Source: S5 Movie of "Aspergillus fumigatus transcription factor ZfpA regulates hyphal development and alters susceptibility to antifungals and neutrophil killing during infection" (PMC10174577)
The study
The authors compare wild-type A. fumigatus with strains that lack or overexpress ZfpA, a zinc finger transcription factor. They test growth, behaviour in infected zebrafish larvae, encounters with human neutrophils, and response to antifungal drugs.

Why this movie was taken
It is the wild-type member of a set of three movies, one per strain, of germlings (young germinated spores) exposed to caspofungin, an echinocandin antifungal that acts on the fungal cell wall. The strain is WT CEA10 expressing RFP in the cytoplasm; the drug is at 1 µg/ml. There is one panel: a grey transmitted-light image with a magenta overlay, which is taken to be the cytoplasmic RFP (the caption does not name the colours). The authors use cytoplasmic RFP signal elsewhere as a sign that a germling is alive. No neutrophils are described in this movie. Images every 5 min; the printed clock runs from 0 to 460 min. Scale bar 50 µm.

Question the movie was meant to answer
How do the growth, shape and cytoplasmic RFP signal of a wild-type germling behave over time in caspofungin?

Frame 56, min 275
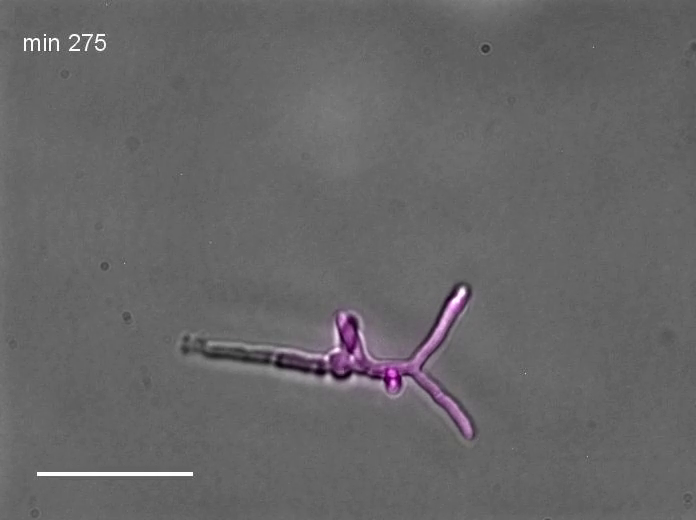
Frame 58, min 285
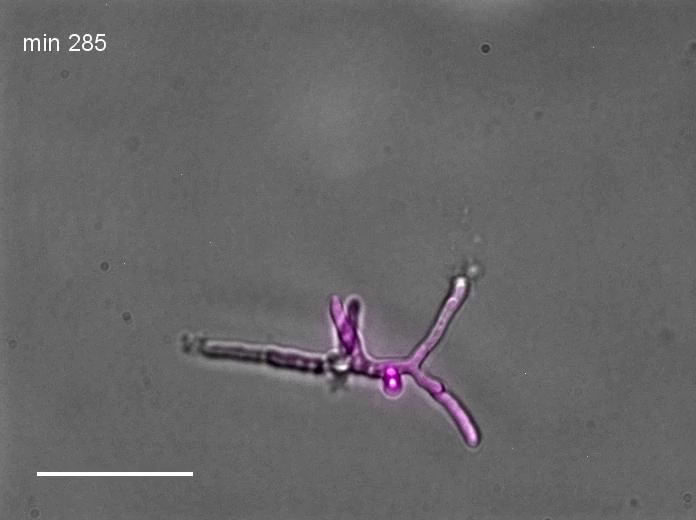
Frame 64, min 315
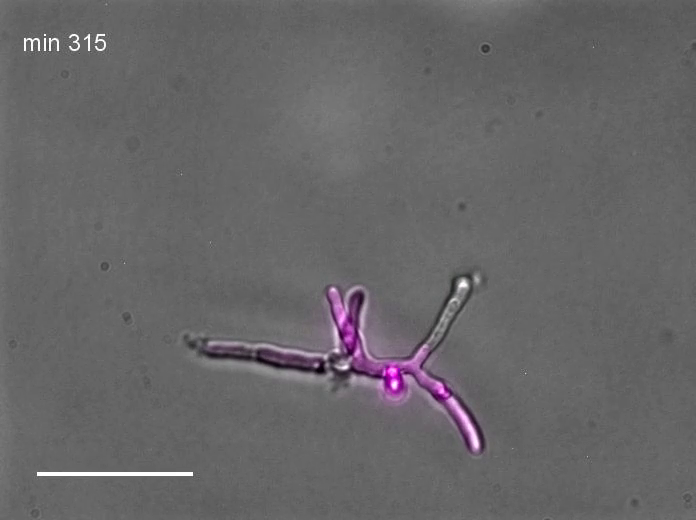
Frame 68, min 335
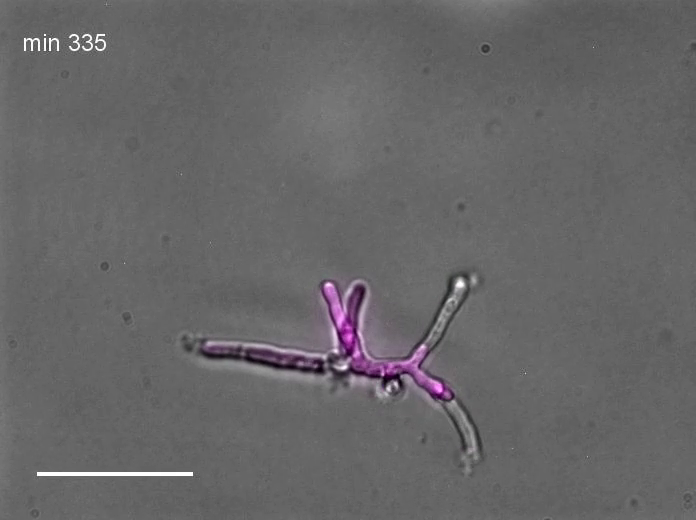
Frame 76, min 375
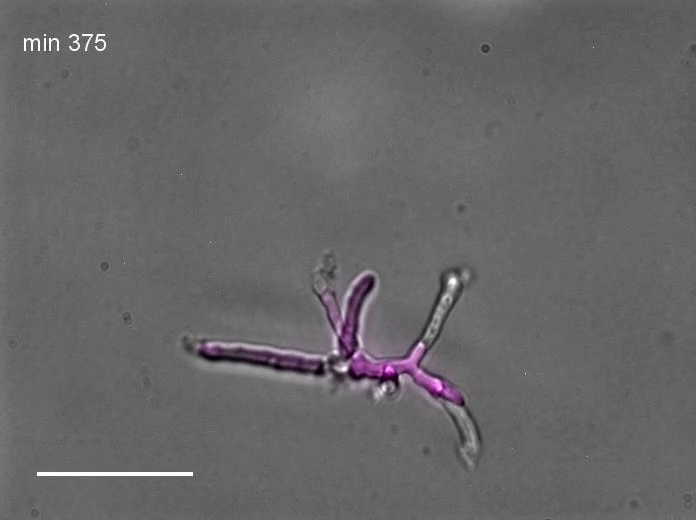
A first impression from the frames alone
An apparently isolated hyphal segment refills a burst end longer than itself. Seen: the distal 20-25 µm loses RFP at 265 min. The conidium at the other end fails by 285. RFP nevertheless returns along the whole shell by about 300 and rises until it is continuous with the living segment by about 350. Known: resuscitation of lysed tips and intrahyphal growth are both described for caspofungin-treated A. fumigatus. Inference: if both ends are sealed, the donor segment must supply a larger volume without help from the rest of the cell, with no obvious dimming or shrinking of its own. It could do this by vacuole expansion, water uptake, new RFP synthesis or unplugging a septum into residual cytoplasm. The material budget is the unexplained part.

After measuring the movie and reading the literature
One burst fungal thread end refills
In one of five branches of a drug-treated fungus that burst, the emptied 25 µm end regained its red cell-content marker within about 20 minutes, while the 13 µm living piece beside it, cut off by a dead spore, did not dim and a visible front crept from it into the emptied end.

What cannot be tested here comes first: the source of the returning signal needs a photoconvertible marker and raw data, and the case is one event. Of five burst branch ends in this wild-type germling, one refills over its length; the other four stay near zero for as long as they could be followed (20 to about 165 min).

In that one, the outer 25 µm of the second germ tube empties at 265 min: RFP falls from about 20,700 to 900 units, and brightfield contrast and width drop. A 13 µm segment survives between shell and conidium. By 285 the conidium fails too, and RFP there drops to near zero, so no bridge is resolved. RFP is back along the shell by 285, earlier than the first reader said; coarse colour coding means it may have begun before. It rises for an hour, and brightfield contrast and later width recover.

The survivor does not dim. A sharp front leaves it and moves into the shell at 0.19 µm/min, against 0.22 for the intact tip. RFP per length ahead of the front rises about 1.6-fold, its total 5-20%. Total RFP rises at 98-292 units/min afterwards and 152-272 before the burst, depending on window, so most of the 'missing' budget needs nothing unusual: the shell kept most of its width and synthesis plausibly continued.

Several measurements go against a simple donor-fed story. The step by 285 has no donor loss, and another living branch brightens then too. The far tip is brightest, so surviving cytoplasm in the shell is a serious rival. An unrelated hypha steps up at 300 min, so budgets are approximate.

In the deletion mutant, one of seven emptied regions refills, within 5 min (3,900 to 82,700 units), while its living neighbour's signal falls. That suggests bulk flow, a different mode. The overexpression movie has no lysis.

The paper's text that I read, Fig 7, S2 Fig and the reviewer reply describe loss of RFP, not its return. PMC12884456, opened, already describes 'resuscitative growth' with recovered cytosolic fluorescence in 33 of 81 lysed A. fumigatus tips, and intrahyphal growth. What is left is one measured case with a small, isolated neighbour and a visible front: a new case of a known kind.

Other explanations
1. The shell recovers by itself from residual cytoplasm, donor mattering little (about 25%). For: brightest at the far tip, minimum between tip and front, contrast rises along the shell. Against: coded zero for 15-20 min; the front comes from the donor side. Not excluded.
2. Bulk inflow from the donor through a reopened septum as the whole cause (about 10%). For: abrupt whole-length return by 285; S6 shows such an event. Against: in S6 the donor's signal falls, in S5 it does not.
3. Pure intrahyphal growth (about 4%). For: moving front near tip speed. Against: RFP about 20 µm ahead of the front by 285; one tip would need over 1 µm/min.
4. Bleed-through, focus or codec artefact (about 4%). For: coarse chroma, a brightening of another branch at 285, a step at 300. Against: four other shells near zero, no drift, brightfield recovery.
5. Feed past the dead conidium (about 2%). Against: profile near zero there. A link below resolution cannot be excluded.

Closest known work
PMC12884456 (opened): nearest. 33 of 81 caspofungin-lysed A. fumigatus tips show 'resuscitative growth', full recovery of intracellular cytosolic fluorescence without de novo intrahyphal growth, from 45 min to 9 h; also in subapical compartments; retrograde intrahyphal growth toward the mother spore is described too. Same: species, drug, loss and return of a cytosolic marker, renewed tip. Left as new: one case in which the neighbour is a 13 µm segment cut off by a dead conidium and shorter than the shell, with a front moving through the refilling shell and both sides measured.
PMC11069582 (opened): plugged septa and intrahyphal hyphae after tip lysis; refilling not found in passages read.
PMC13321839 (opened): search terms for regrowth or refilling hit only a reference.
PMC5610538 (not available): cited source for regenerative intrahyphal growth, known only through the papers above.
PMC5519613 (not opened; abstract opening): A. niger apical compartments can grow on after the second compartment is cut.

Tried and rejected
Rejected as full explanations: bleb glare, frame drift, codec persistence (four other shells near zero), a link past the conidium. Withdrawn or narrowed: 'RFP rises at the pre-burst rate' (true for 305-345 versus 200-255, but window-dependent); a conserved pool ahead of the front (it still rises 5-20%); a return only at about 300 min (it is 285 or earlier). Refilling as a general fate of burst ends was tested and fails: 1 of 5 in S5, 1 of 7 in S6. In S6 the far part of the donor fluctuates with focus (163,000-205,000 from 410 to 445 min), so its loss is not a calibrated amount.

